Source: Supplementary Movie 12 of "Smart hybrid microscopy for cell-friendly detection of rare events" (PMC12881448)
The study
The authors build a microscope that watches living COS-7 cells (monkey kidney line) in gentle, label-free phase-contrast. A neural network scores the images live and switches fluorescence on only when its score passes a threshold, to limit light damage.

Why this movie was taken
It is one of five examples in which a network trained to find mitochondrial division sites and the constrictions before them controls imaging of membrane potential. Left: phase-contrast (gray); the paper identifies the tubular organelles as mitochondria. Orange overlay: above-threshold event score, marking where the network detects a candidate site. Right: TMRE fluorescence (magenta), a dye that reports mitochondrial membrane potential. This panel is black and labelled "inactive" when fluorescence is off; that does not mean potential is absent. Single widefield time-lapse, 63x objective, 1 frame per second, clock 0 to 42 s. Scale bar 10 µm.

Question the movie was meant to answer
What happens to the shape and the membrane potential of the mitochondrion at and around a detected site while fluorescence is on?

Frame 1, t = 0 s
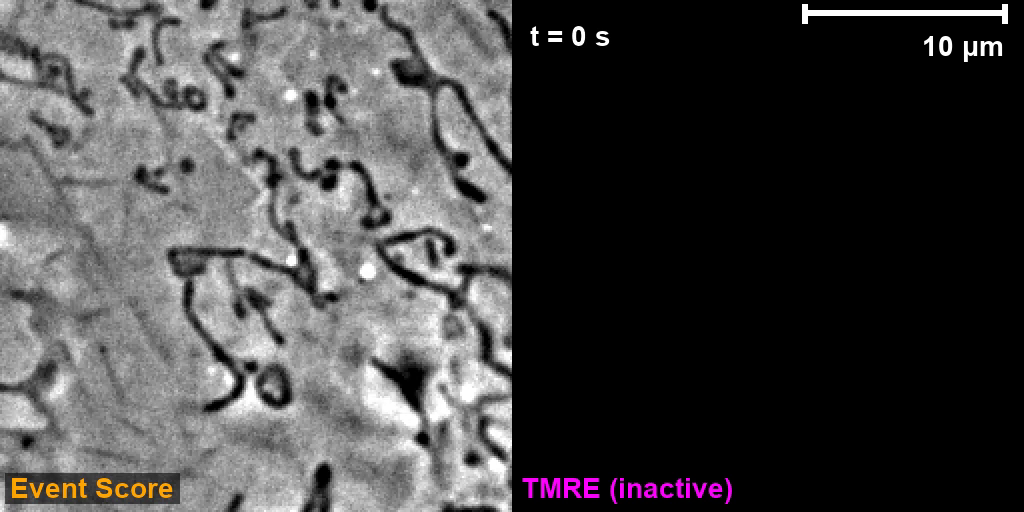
Mitochondria in a flattened region of a COS-7 cell form a partly connected, partly fragmented population. Long, thin tubules, some branched, lie among short curved pieces, small rings and tubules with swollen, bulb-like ends. Such mixed shapes fit a network that both divides and fuses, although one frame shows neither event. The organelles appear dark without a label because their dense contents shift the phase of light more than the surrounding cytosol does. The faint straight lines beside them are probably actin stress fibres.

From other work, ER and actin help narrow a tubule, and the dynamin-related GTPase Drp1 then assembles around the neck and tightens it until the membranes part; mitofusins and OPA1 rejoin mitochondria. Not every constriction ends in division. Meanwhile, the respiratory chain pumps protons out of the matrix, making it electrically negative, so the cationic dye TMRE accumulates there in proportion to the potential. The experiment asks whether that potential stays shared or changes locally as a tubule narrows, and whether it differs between daughters if it splits.

For now, no site carries an above-threshold score, and TMRE excitation is off. The frame therefore gives baseline shape, while membrane potential remains unmeasured.

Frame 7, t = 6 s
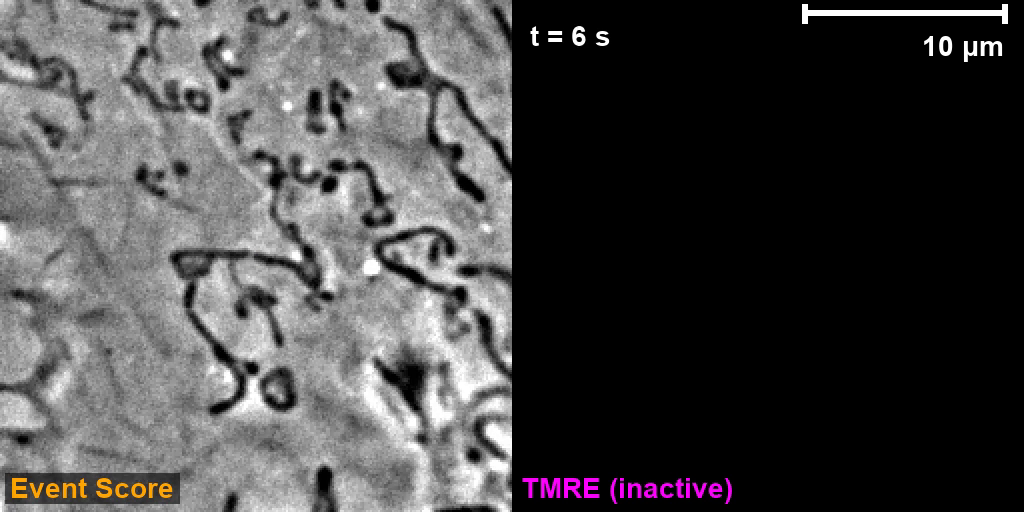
The branched mitochondrion beside the open loop appears to be losing links at its three-way junction. At the start, a short bridge joined the junction to the arm running toward the cell's right-hand side, and a second arm continued downward. The bridge fades over the first few seconds, and by 6 s both arms end visibly short of the junction, which has become a compact knob. Drp1-driven scission near a branch point would fit, as would pulling by motors or ER on an already thin neck. However, a link too thin for phase contrast, or one tilted out of focus, could still connect them, so this is a possible division rather than a proven one.

Inside the loop, a short rod that lay free at the start meets the loop's curled end by about 4 s and then hangs from it like a hook. This is a contact, probably made by motor-driven drift; fusion is not shown.

Elsewhere, the tubules and ring mostly bend and shift slightly while keeping their connections. No site is marked above threshold, even at this junction, so TMRE stays off and we cannot tell whether the separating arms still share a membrane potential.

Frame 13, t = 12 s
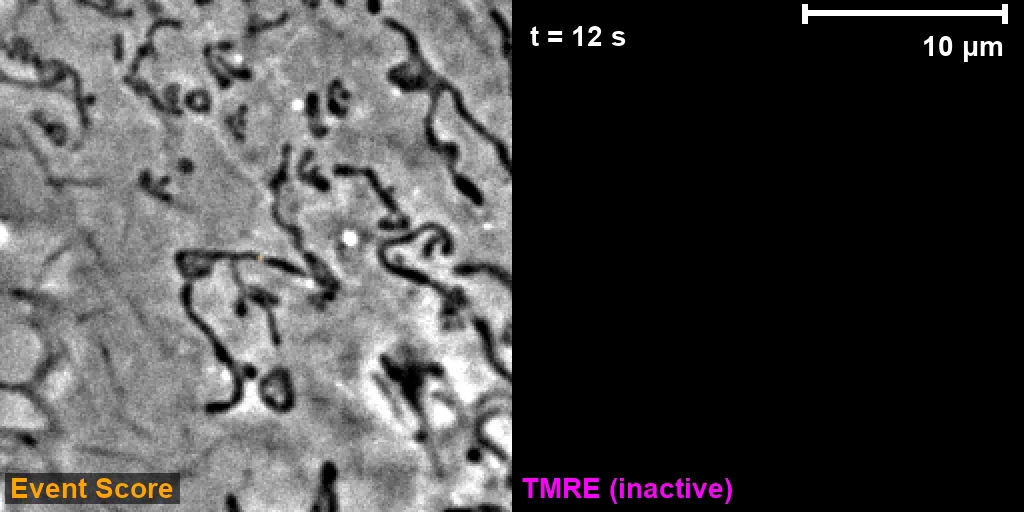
The long tubule running from the flattened, ring-like bulb to the swollen bend now has a candidate division site partway along it. The network marks it from 8 to 11 s, and it stays at the same place on the organelle, as expected for a real local narrowing. A thin, pale stretch separates darker segments here and was already present at 0 s, so the network is picking out a pre-existing neck. What changes is tension: the span from bulb to neck lengthens from about 3.7 µm at 7 s to 4.2 µm at 12 s and pales slightly, as a stretched tubule would. ER, actin or early Drp1 could also be squeezing it. By 12 s the score has almost faded and no gap has opened, so the neck may be stalled or relaxing; division is not shown.

The network also marks, at 8 s only, one arm of the branched mitochondrion above the open loop.

Above the long tubule, a curled tubule end straightens, and a rounded fragment draws against a small U-shaped one. The neighbouring arm's swollen tip swings toward the open loop, probably carried by motors. These are close contacts, not demonstrated fusions.

TMRE remains inactive, so potential across the neck is still unmeasured.

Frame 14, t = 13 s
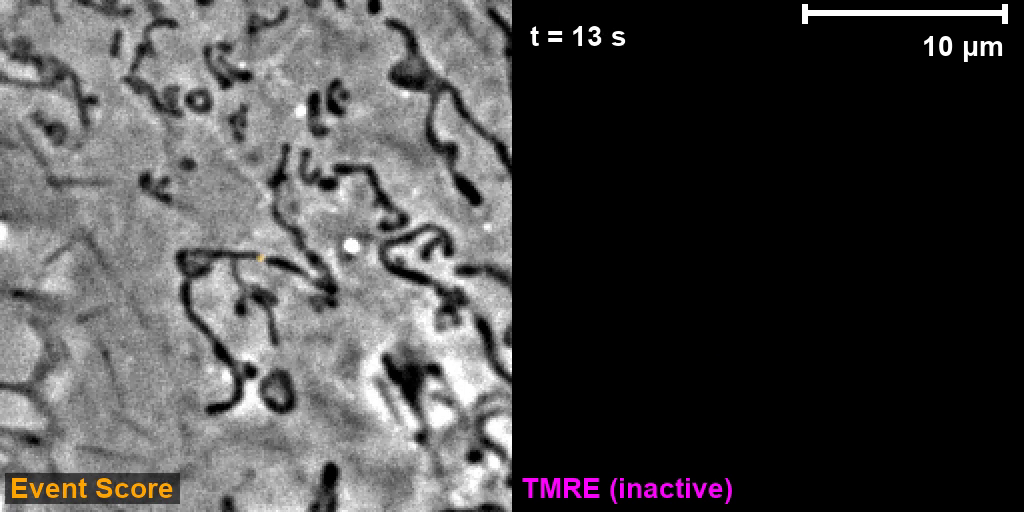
The mitochondrion is probably still constricted at the candidate site rather than recovering. The event score, almost gone at 12 s, strengthens again at 13 s on the same short stretch of tubule, and the darker segments on either side now end more distinctly at the pale neck. This weakens my earlier suggestion that the neck was relaxing, although one second of renewed score could also reflect fluctuation in detection. ER, actin or Drp1 could be holding or tightening the neck. The segments keep nearly the same spacing, so there is no recoil or retraction to indicate that the membranes have parted, and the overlay itself hides the narrowest point.

On the far side of the site, the thick segment's inner end shifts down toward the swollen bend, changing the angle between the two arms. Motors or tension along the tubule could do this, and such tension might also load the neck.

TMRE is still inactive, so potential across the neck remains unmeasured.

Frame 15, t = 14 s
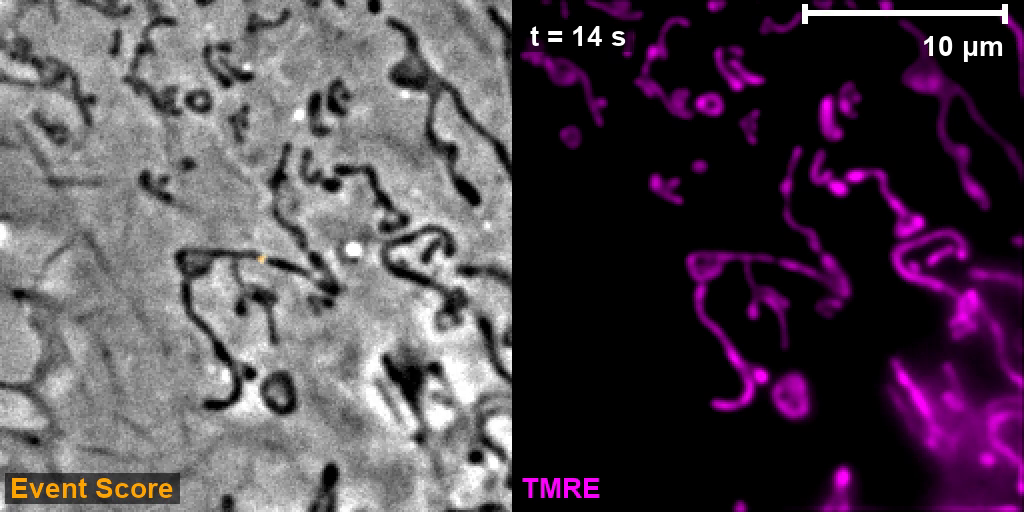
The mitochondrion is polarised on both sides of the candidate neck: with the score still present, TMRE imaging has come on and both segments hold dye. The sudden signal reflects excitation starting, not repolarisation.

Between the segments, TMRE falls to a narrow dip at the marked site, to about two fifths of the dimmer side, but not to the empty background. Because the dye sits in the matrix, this supports a real constriction with little matrix left in it, and the remaining signal favours a thin bridge. A dip this close to the resolution limit cannot settle the matter, so neither division nor electrical separation is shown. The segment nearer the swollen bend is brighter by the neck, but it is also thicker and holds more dye, so this need not mean a higher potential.

At the three-way junction, TMRE shows the knob joined to the open loop and possibly linked by a faint thread to the downward arm. I would therefore withdraw the suggestion that this arm had separated; the other arm still ends across a gap.

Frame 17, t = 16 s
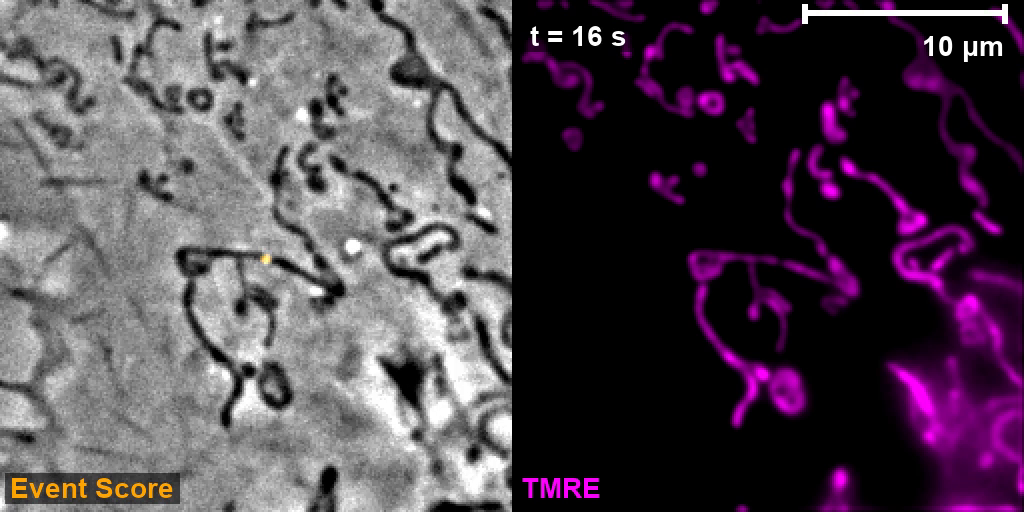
The candidate neck stays constricted with polarised matrix on both sides, and no gap has opened. TMRE still dips at the same narrow place, while the bulb-side segment lengthens slightly, from about 4.3 to 4.6 µm. The score vanishes at 15 s and returns stronger at 16 s while the dip hardly changes, so the score is fluctuating around a persistent narrowing. A thin bridge probably remains, and electrical continuity is untested.

A clearer separation occurs elsewhere: the neighbouring arm's swollen tip and the rounded end of the U-shaped fragment, touching or nearly so at 14 s, draw about a micrometre apart as the arm straightens. Both ends keep strong TMRE signal. Motor pulling or released tension could move them; an unfused contact fits best, though rupture of a fine link is possible.

A short, bright rod also comes in from the cell's right-hand side, travelling over 1 µm between 15 and 16 s to lie just below the lower arm tip of the branched mitochondrion. That speed fits motor transport of a separate small mitochondrion.

The strand from the open loop to the junction knob thins but remains faintly visible. The lower tubule's free end swings downward, and the ring moves against its side knob without demonstrated fusion.

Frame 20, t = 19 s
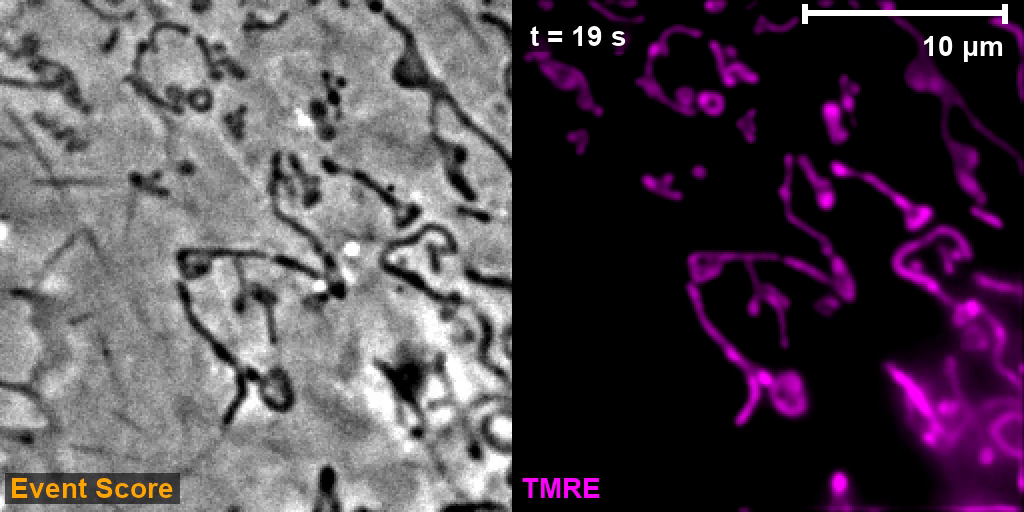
The candidate neck persists without visible division, and the matrix on both sides remains polarised. Its score disappears, returns weakly at 18 s and is absent again by 19 s, yet the pale stretch and narrow TMRE gap remain and the segments do not recoil. Constriction without detectable depolarisation is the best reading, though a fine membrane link and electrical continuity remain unresolved.

At the three-way junction, the strand from the open loop straightens but stays attached to the knob, so its earlier thinning did not lead to a break. The downward arm's upper end bends toward the knob and by 19 s nearly joins it, supporting a retained or re-formed link; close apposition alone could look similar. The loop widens as its free inner end swings round.

The U-shaped fragment unbends into a short rod beside the long tubule's tip, keeping its TMRE. Motor pulling or elastic relaxation could reshape it; fusion is not shown.

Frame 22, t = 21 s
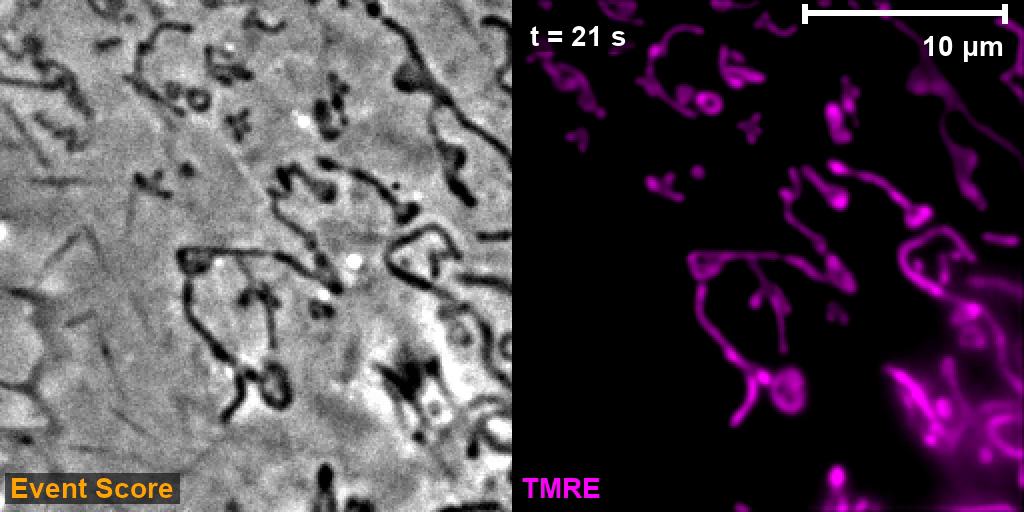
The candidate neck remains intact, as far as these frames can show, and the mitochondrion stays polarised on both sides. No score returns, TMRE keeps its narrow dip there, and the segments neither recoil nor lose dye. A stalled constriction fits better than recent scission.

At the long tubule's free tip, shape changes sharply. Within two seconds the tip buckles into a zigzag, while the short rod made from the U-shaped fragment tilts until its end meets it. Motor pulling or contact with ER could fold such a thin tubule. Phase contrast makes the two look joined, but their TMRE signals remain distinguishable and do not equalise, so docking is likelier than completed fusion.

The separate bright rod that had waited below the branched mitochondrion's lower arm tip leaves between 19 and 20 s, moving over 1 µm back toward the cell's right-hand side. Both partners keep TMRE, so this looks like a contact that did not become fusion.

A small, weakly TMRE-labelled body touching the swollen bend moves clear of it. It was already dimmer, so it may have been a separate neighbour rather than a new daughter.

At the three-way junction, the downward arm now runs continuously into the loop's strand, strengthening the case for a retained or re-formed link.

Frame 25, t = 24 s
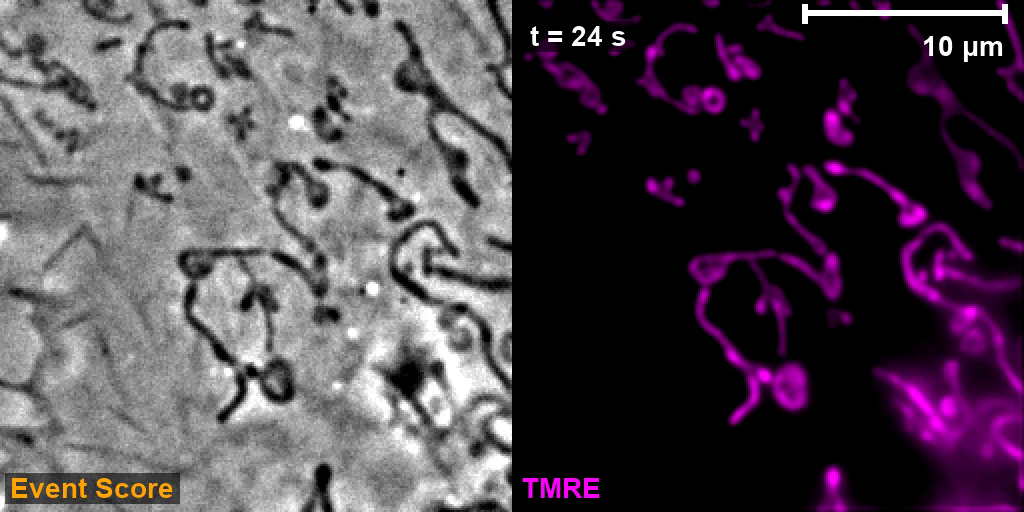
The tubule that ended outside the open loop, probably the right-hand arm that earlier lost its bridge, now pushes into the loop's mouth and meets its hooked inner end. Its tip advances about 1 µm, mostly after 22 s, a speed that fits motor transport along microtubules, though ER could also pull it. By 24 s phase contrast shows the two touching, and TMRE looks almost continuous between them. Both were already polarised and TMRE exchanges freely, so a shared signal cannot prove that the matrices have merged. In other cells, tip-to-side contacts often precede mitofusin-driven fusion; here only contact is shown.

The candidate neck keeps its pale gap and TMRE dip, with no score, recoil or depolarisation, which further favours a stalled constriction. The swollen bend swings sideways and upright, yet this movement does not snap the neck. The zigzag tip folds more tightly beside the short rod, but their TMRE signals remain distinguishable, so docking still fits best.

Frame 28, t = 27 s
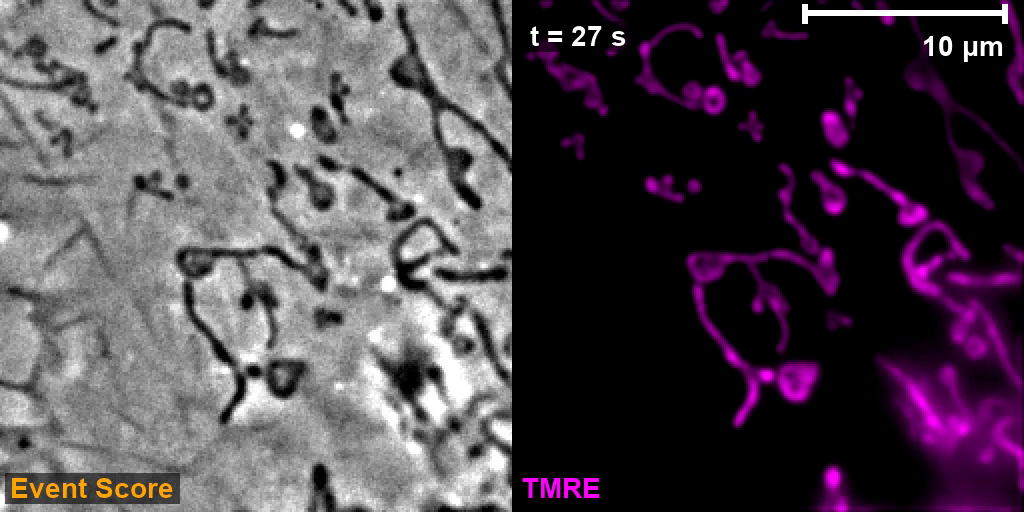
The candidate constriction eases without dividing, as the tubule goes slack. From 24 to 27 s the swollen bend swings back and the span from bulb to neck shortens from about 4.3 to 4.0 µm; meanwhile the neck darkens in phase contrast and its TMRE rises from about half to two thirds of the dimmer side. Matrix probably flowed back as tension dropped, though release of ER, actin or an immature Drp1 collar could add to this. The narrowing is not gone: the neck is about as dark as at the start of the movie. Both sides remain polarised.

Two contacts also come apart. The zigzag tip and short rod separate by 25 s, and the tubule in the loop's mouth loses the hook by 26 s. All keep TMRE, so these look like dockings that did not proceed to fusion. The hook's free end swings across to meet the loop's opposite wall by 26 s, shaping a closed compartment, while a faint, beaded thread still joins the hook to the loop's curled end. Self-fusion could follow, but only contact is shown.

At the three-way junction, the downward arm parts from the loop's strand and knob around 26 s. I would therefore correct the “retained or re-formed link” reading: apposition is equally plausible, as is rupture of a weak link.

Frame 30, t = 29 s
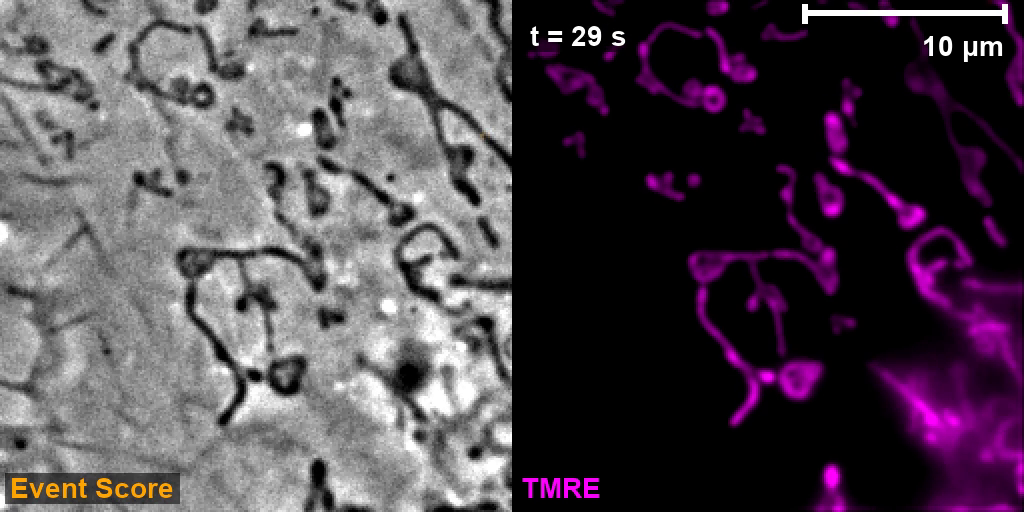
A short separate mitochondrion docks again on the lower arm of the dim branched mitochondrion above the open loop. The rod, probably the same one that visited earlier, lies near the cell's right-hand side at 27 s; at 28 s it reaches the arm's tip end to end, and by 29 s a gap with no TMRE divides them. The arm does not shorten or lose material as the rod appears, and the rod is the brighter of the two, so this is an arrival and contact rather than a division. The network instead marks the sister arm at 28 s, with only a trace left at 29 s.

That branched mitochondrion is also losing TMRE. Since 14 s its bulb has fallen by about half and its arm tip by about 40%, while brighter neighbours lost only about 5%. A falling potential fits best, although no potential-independent marker confirms it.

The open loop's hook stays joined or apposed to the opposite wall; what opens is the thin, beaded link between the hook and the loop's own curled end, while the tubule at its mouth retreats. The arc and its neighbouring J-shaped rod now meet end to end, with TMRE retained, but fusion is not shown.

The original neck still dips to just over half of the dimmer side in TMRE, so its relaxation is incomplete.

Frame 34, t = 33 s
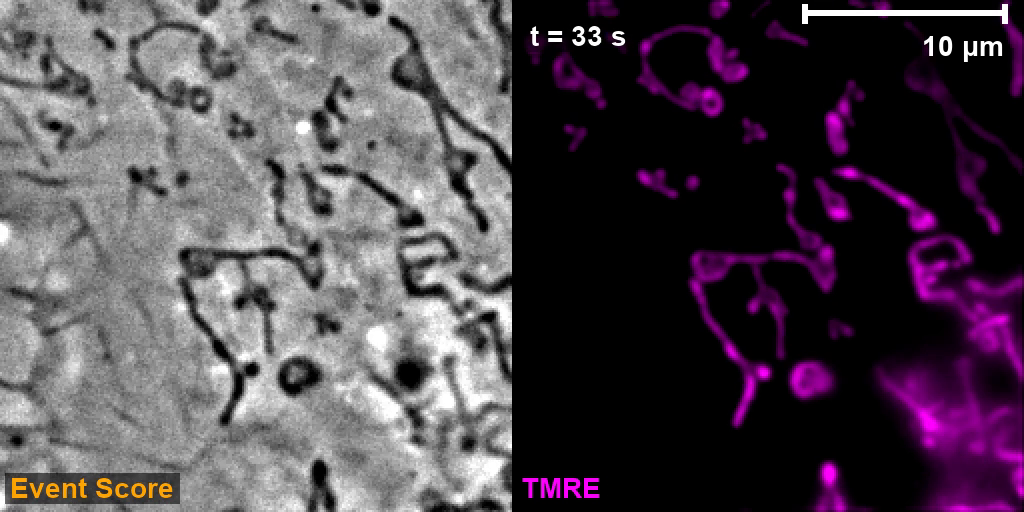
The short rod closes on the arm of the dim branched mitochondrion. A gap empty of TMRE persists at 30 s, narrows by 31 s, and by 33 s the two look joined through a narrow waist, the rod still clearly brighter. Docking of a separate mitochondrion fits best; fusion could follow, but the unequal TMRE gives no sign that the two now share one matrix.

The ring holds its place beside the lower tubule's side knob until about 32 s, then moves off and changes shape, both keeping TMRE. Release of an unfused contact fits best. Just below the flattened bulb, the descending tubule's upper end swings to one side of the bulb, as it did briefly at 19 s. The pale gap and TMRE dip at this join have been there throughout, so this is a weak, flexible link or contact moving rather than a new break.

The open loop's hook stays against the opposite wall, and the beaded thread to the loop's curled end fills in again. Repair of the compartment by self-fusion is possible but unproven. No score returns, and the original neck shows no division; its TMRE dip deepens again to about half of the dimmer side while the tubule on both sides keeps its dye.

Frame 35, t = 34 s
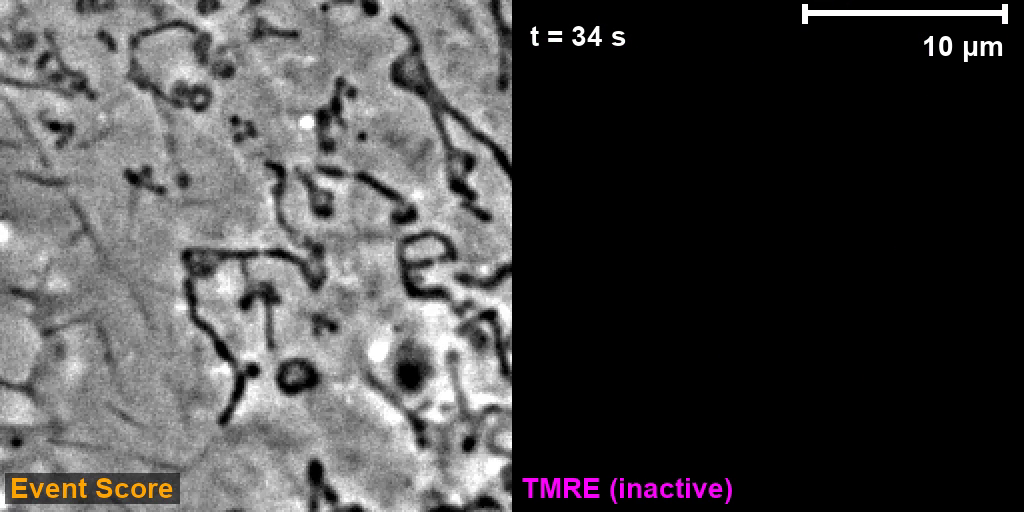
The mitochondria have not suddenly depolarised: TMRE imaging has switched off after several seconds without an above-threshold score, and the organelles keep their dark, dense outlines. Over the 14–33 s window, the original neck stayed narrow, easing most at about 27 s, and neither side lost more dye than the field-wide dimming of about 15%. The dim branched mitochondrion is the exception: it lost about half its TMRE, gradually and mostly after 18 s. It was not fading from view in phase contrast, so partial depolarisation is the likeliest reading, without a division to account for it.

Just below the flattened bulb, the descending tubule's upper end swings back beneath the bulb, restoring the join of earlier frames. Tension or motors could move it this far in a second, and a weak flexible link or contact would allow it.

On the dim branched mitochondrion, the docked rod tilts and sits offset from the arm again, so the join there is weak: either a fine thread or mere contact. The loop's hook stays close to the opposite wall.

